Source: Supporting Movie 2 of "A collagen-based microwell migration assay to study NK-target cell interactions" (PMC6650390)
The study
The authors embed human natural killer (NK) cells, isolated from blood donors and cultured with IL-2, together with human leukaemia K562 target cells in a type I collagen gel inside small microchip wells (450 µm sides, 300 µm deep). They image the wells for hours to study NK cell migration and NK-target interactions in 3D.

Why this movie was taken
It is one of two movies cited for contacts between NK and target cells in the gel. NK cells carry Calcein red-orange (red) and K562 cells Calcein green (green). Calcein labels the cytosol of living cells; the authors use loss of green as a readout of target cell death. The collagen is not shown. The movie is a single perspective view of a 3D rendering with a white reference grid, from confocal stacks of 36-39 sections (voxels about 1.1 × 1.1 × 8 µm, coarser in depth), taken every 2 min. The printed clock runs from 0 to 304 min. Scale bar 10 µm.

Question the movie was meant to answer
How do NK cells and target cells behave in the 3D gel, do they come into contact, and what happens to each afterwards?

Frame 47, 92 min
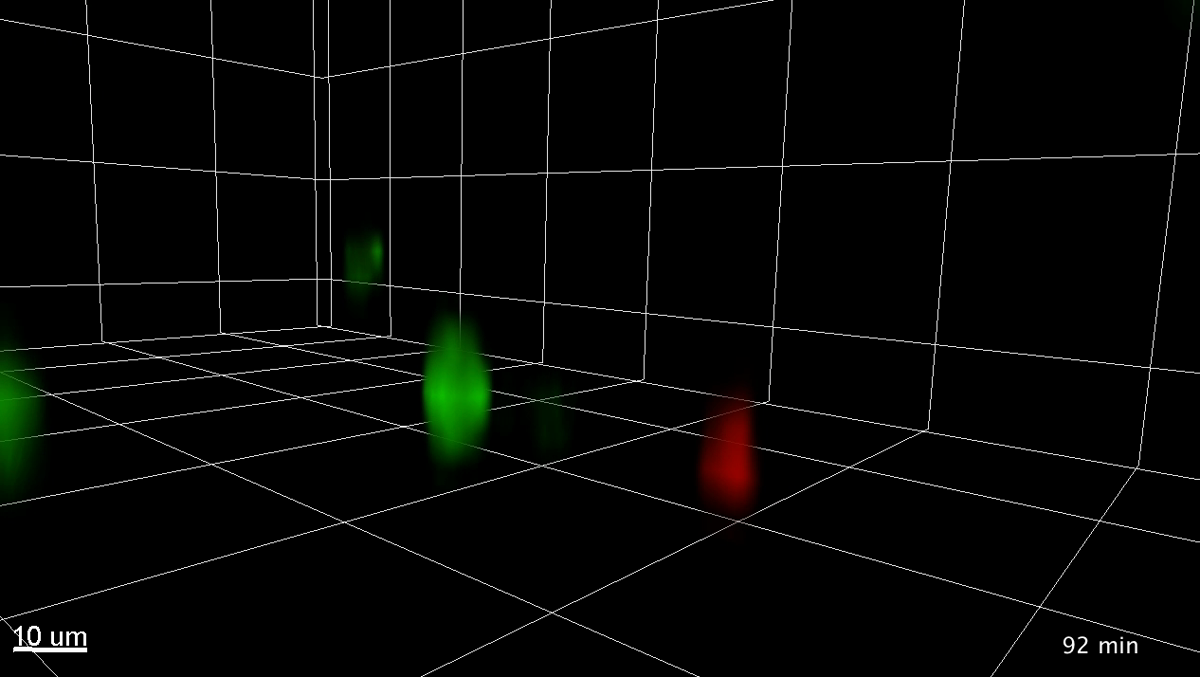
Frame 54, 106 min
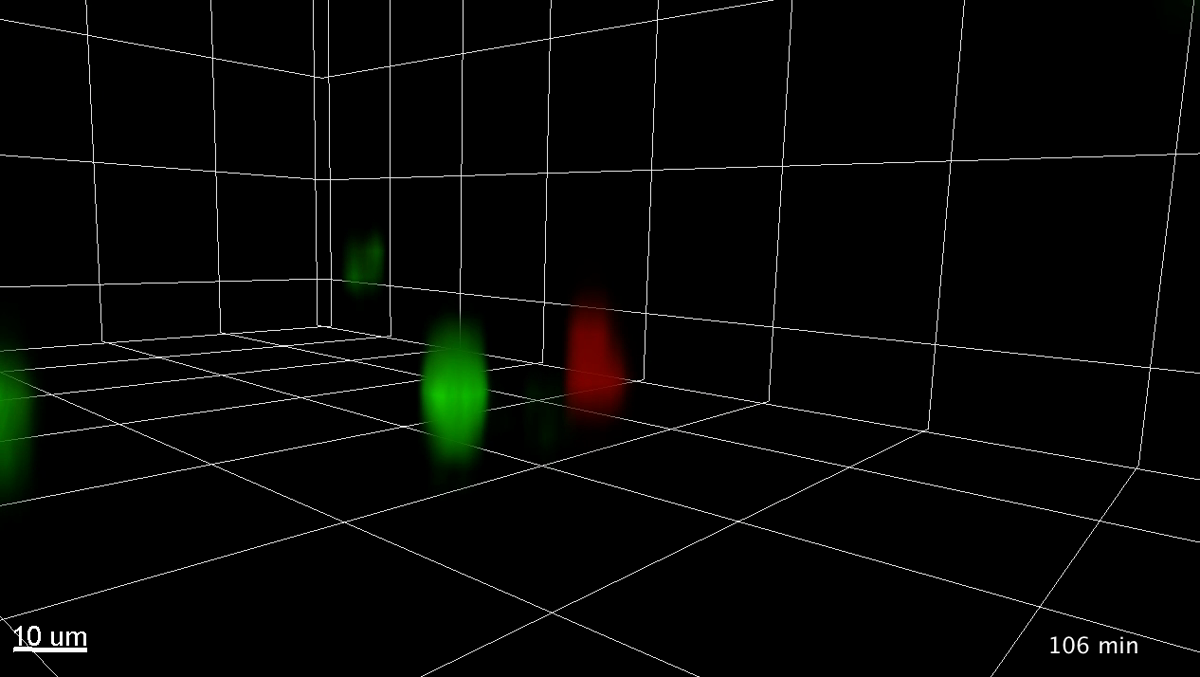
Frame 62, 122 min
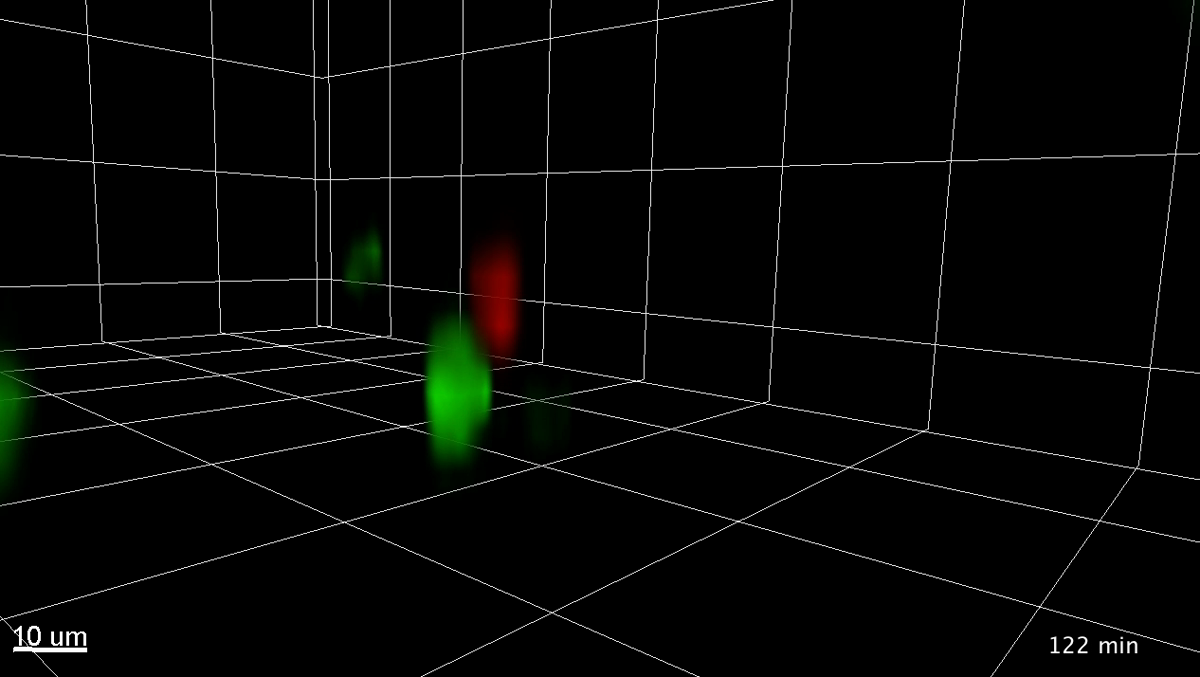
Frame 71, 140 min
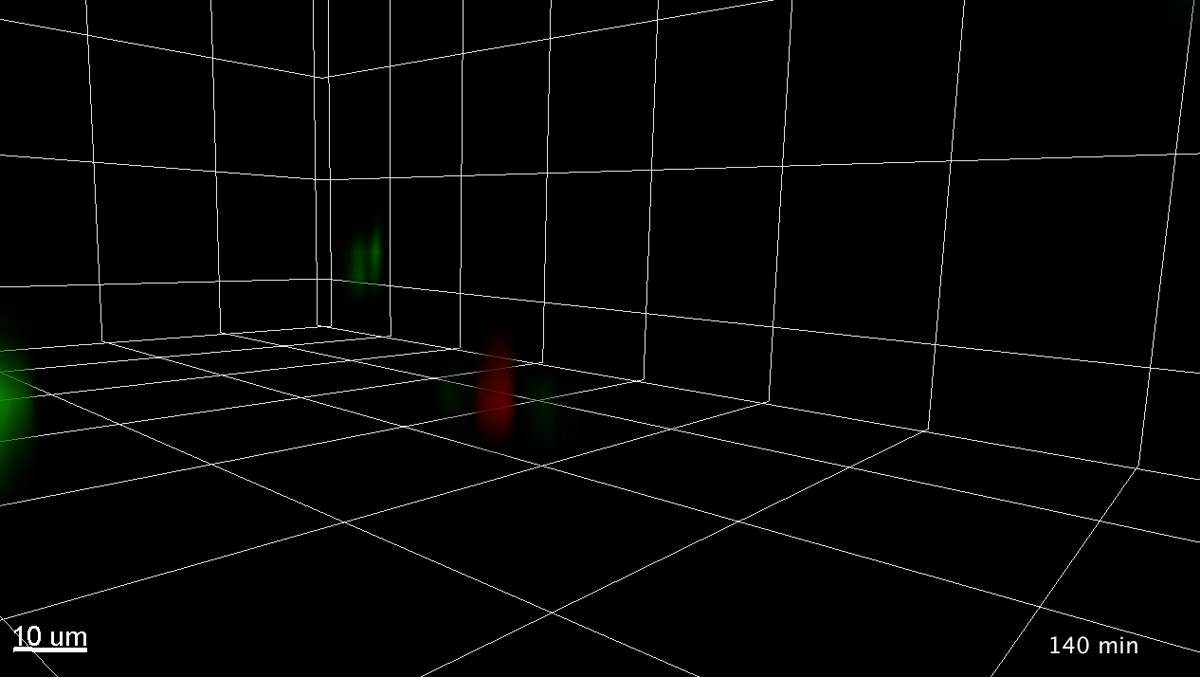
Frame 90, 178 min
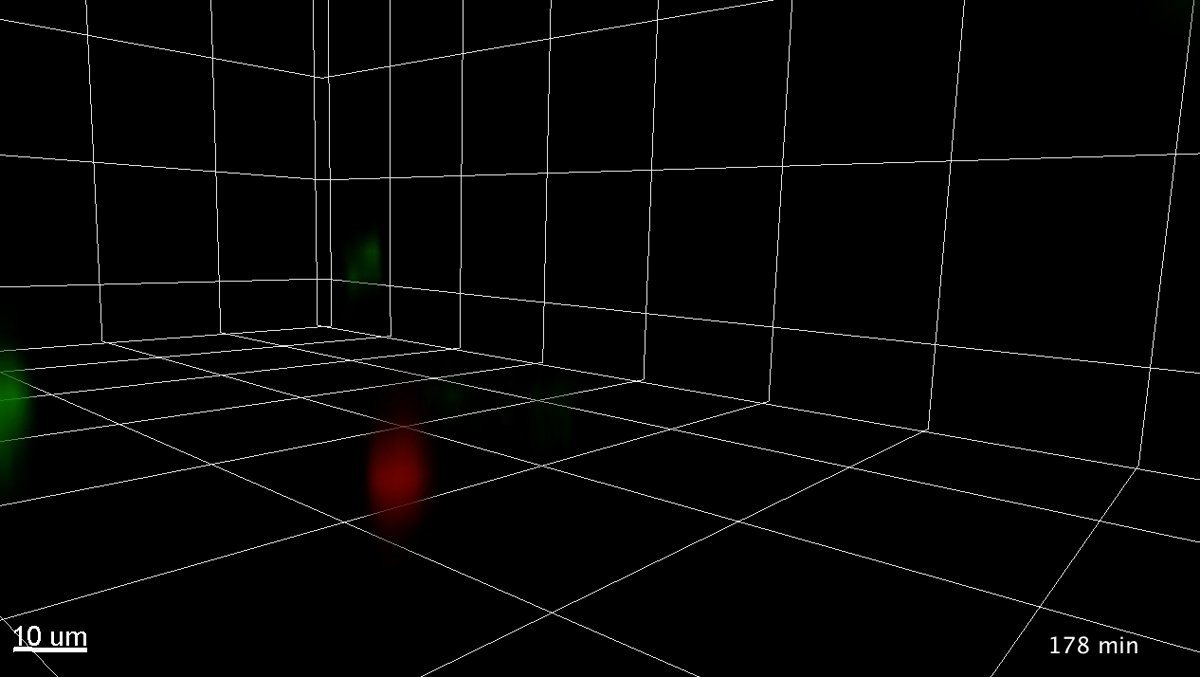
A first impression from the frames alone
The killer compacts against the target's side just before abrupt lysis, then elongates within one interval. Seen: at 130 min the NK cell is dim and split into two lobes near the target's upper flank. At 138 min it is one of its smallest, brightest profiles, flush with the target's side. At 140 min the target's dye is almost gone and the NK cell is taller and dimmer. The notes put the first possible contact at about 128 min and withdrawal by 142-144 min. Known: fast calcein loss fits perforin-type membrane failure, and NK cells can detach after killing. Inference: compaction could mark synapse maturation or late force on the target, and elongation could be rapid release once the target fails. The alternative is ordinary shape cycling that happens to coincide with rupture, since this cell compacts at other times too. This is one event sampled every 2 min.

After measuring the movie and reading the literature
Killer cell rounds, pauses, then elongates around a kill
A natural killer cell was round as it touched a leukaemia cell and longer once that cell had lost its dye, but the same cell paused, rounded and stretched again in the same way well away from any target, and much of the height change in this movie comes from coarse depth slices.

What counts against the finding comes first. The suggested refutation was that the same shape change happens away from targets, and it does. Searching one NK cell's track (frames 22-81) for two or more round, slow frames, I found three episodes, and all three ended in elongation and a faster step. Only one was at the kill. The others were 20-27 and 40-42 µm from any visible green cell, although other NK cells were near one of them. Tests that could show a synapse or force cause (actin, granule or calcium reporters, faster imaging, many kills) cannot be run here.

The kill itself is seen. The central K562 cell loses nearly all its calcein between 138 and 140 min (568 to 20) with the NK cell beside it.

The NK cell's height in this rendering goes 111, 69, 93 px across 136-140 min. Sections are 8 µm apart, about one cell diameter. Vertical profiles show the cell in essentially one section at 138 min and two at 136 and 140 min, so much of the 'compaction' is depth sampling.

Movie 3 is the same event from above: position fit R2 0.988, brightness changes agreeing only at zero lag, target death in the same interval. There the cell does round, with axis ratios 0.81-0.95 at 132-138 min and 0.65 at 140 min, but its footprint is ordinary (56 against a median of 63 µm2). During 130-136 min it lies over a dim green body about 2 µm from the bright target; it then moves at 3.3 µm/min and is flush at 138 min.

Simpler counts agree: as large a one-step elongation occurs in 3 of 43 away intervals, 6 of 14 round frames away elongate by the next frame, and 6 of 56 positions match a round spell then a drop. Independent kills are mixed: a loose match in movie 3, and one round and one elongated NK cell in contact in Fig. 5A.

Nearest known work, by the same group, reports that IL-2-activated NK cells round on contact and return to a migratory shape (PMC3945532). The source links roundness to migration arrest and describes stop-and-go movement; Figs. 1-5 show no lysis-aligned shape.

I commit, for this one cell, to ordinary stop-and-go shape cycling coinciding with lysis (about 55%), with known conjugation rounding and release the main rival (about 38%). Any special role for lysis or force is untested and gets about 4%.

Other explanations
1. Target-induced conjugation rounding, then release. For: published for activated NK cells; round in contact at 138 min and elongated at 140 min; Fig. 5A's second kill looks alike. Against: 2 of 3 such episodes lack a visible target; Fig. 5A's first kill has an elongated NK cell in contact at 30 min, so 1 of 2 there; the round phase began off the bright target. About 38%. It may overlap with the cycle.
2. Rendering artefact alone. For: one section against two. Against: the top view, without depth sampling, shows the shape change. About 3%.
3. Late force on the target, synapse maturation, or release triggered by lysis. For: timing only. Against: footprint not unusually small, same cycle away from targets. Missing tests that cannot be run here: actin, granule or calcium reporters, second-scale imaging, many kills. About 4%.

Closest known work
PMC3945532 (opened), same group, human NK cells in microwells. Same: IL-2-activated NK cells, elongated when migrating, round on target contact, migratory shape afterwards. Different: no collagen gel, often a long attachment, not aligned to dye loss.
PMC6650390 (source, opened): same gel; rounder in migration arrest, stop-and-go migration, short contacts. No lysis-aligned shape.
PMC1828617 (passages opened): serial killing; no shape sequence in them.
PMC7568558 (abstract only): NK killing in collagen; shape not checked.
Left as new: only that one kill in the gel can be seen from two directions with shape at 2 min steps.

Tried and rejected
My first reading, conjugation rounding as favourite (60%), was lowered after the combined shape-and-speed test found the same cycle away from targets. Side-view height as cell size: rejected. Joint node-spacing fits hit the 25 px lower bound, as did several single frames before 69, so only frames 69-75 are used. Movie 3 as a replicate: rejected. Tracking at frame 84 breaks, and frame 18 has a poor position fit; frames before 21 are not counted. Movie 3's central target appears saturated, so it cannot show a small early green fall. The episode criteria were set after seeing the data.

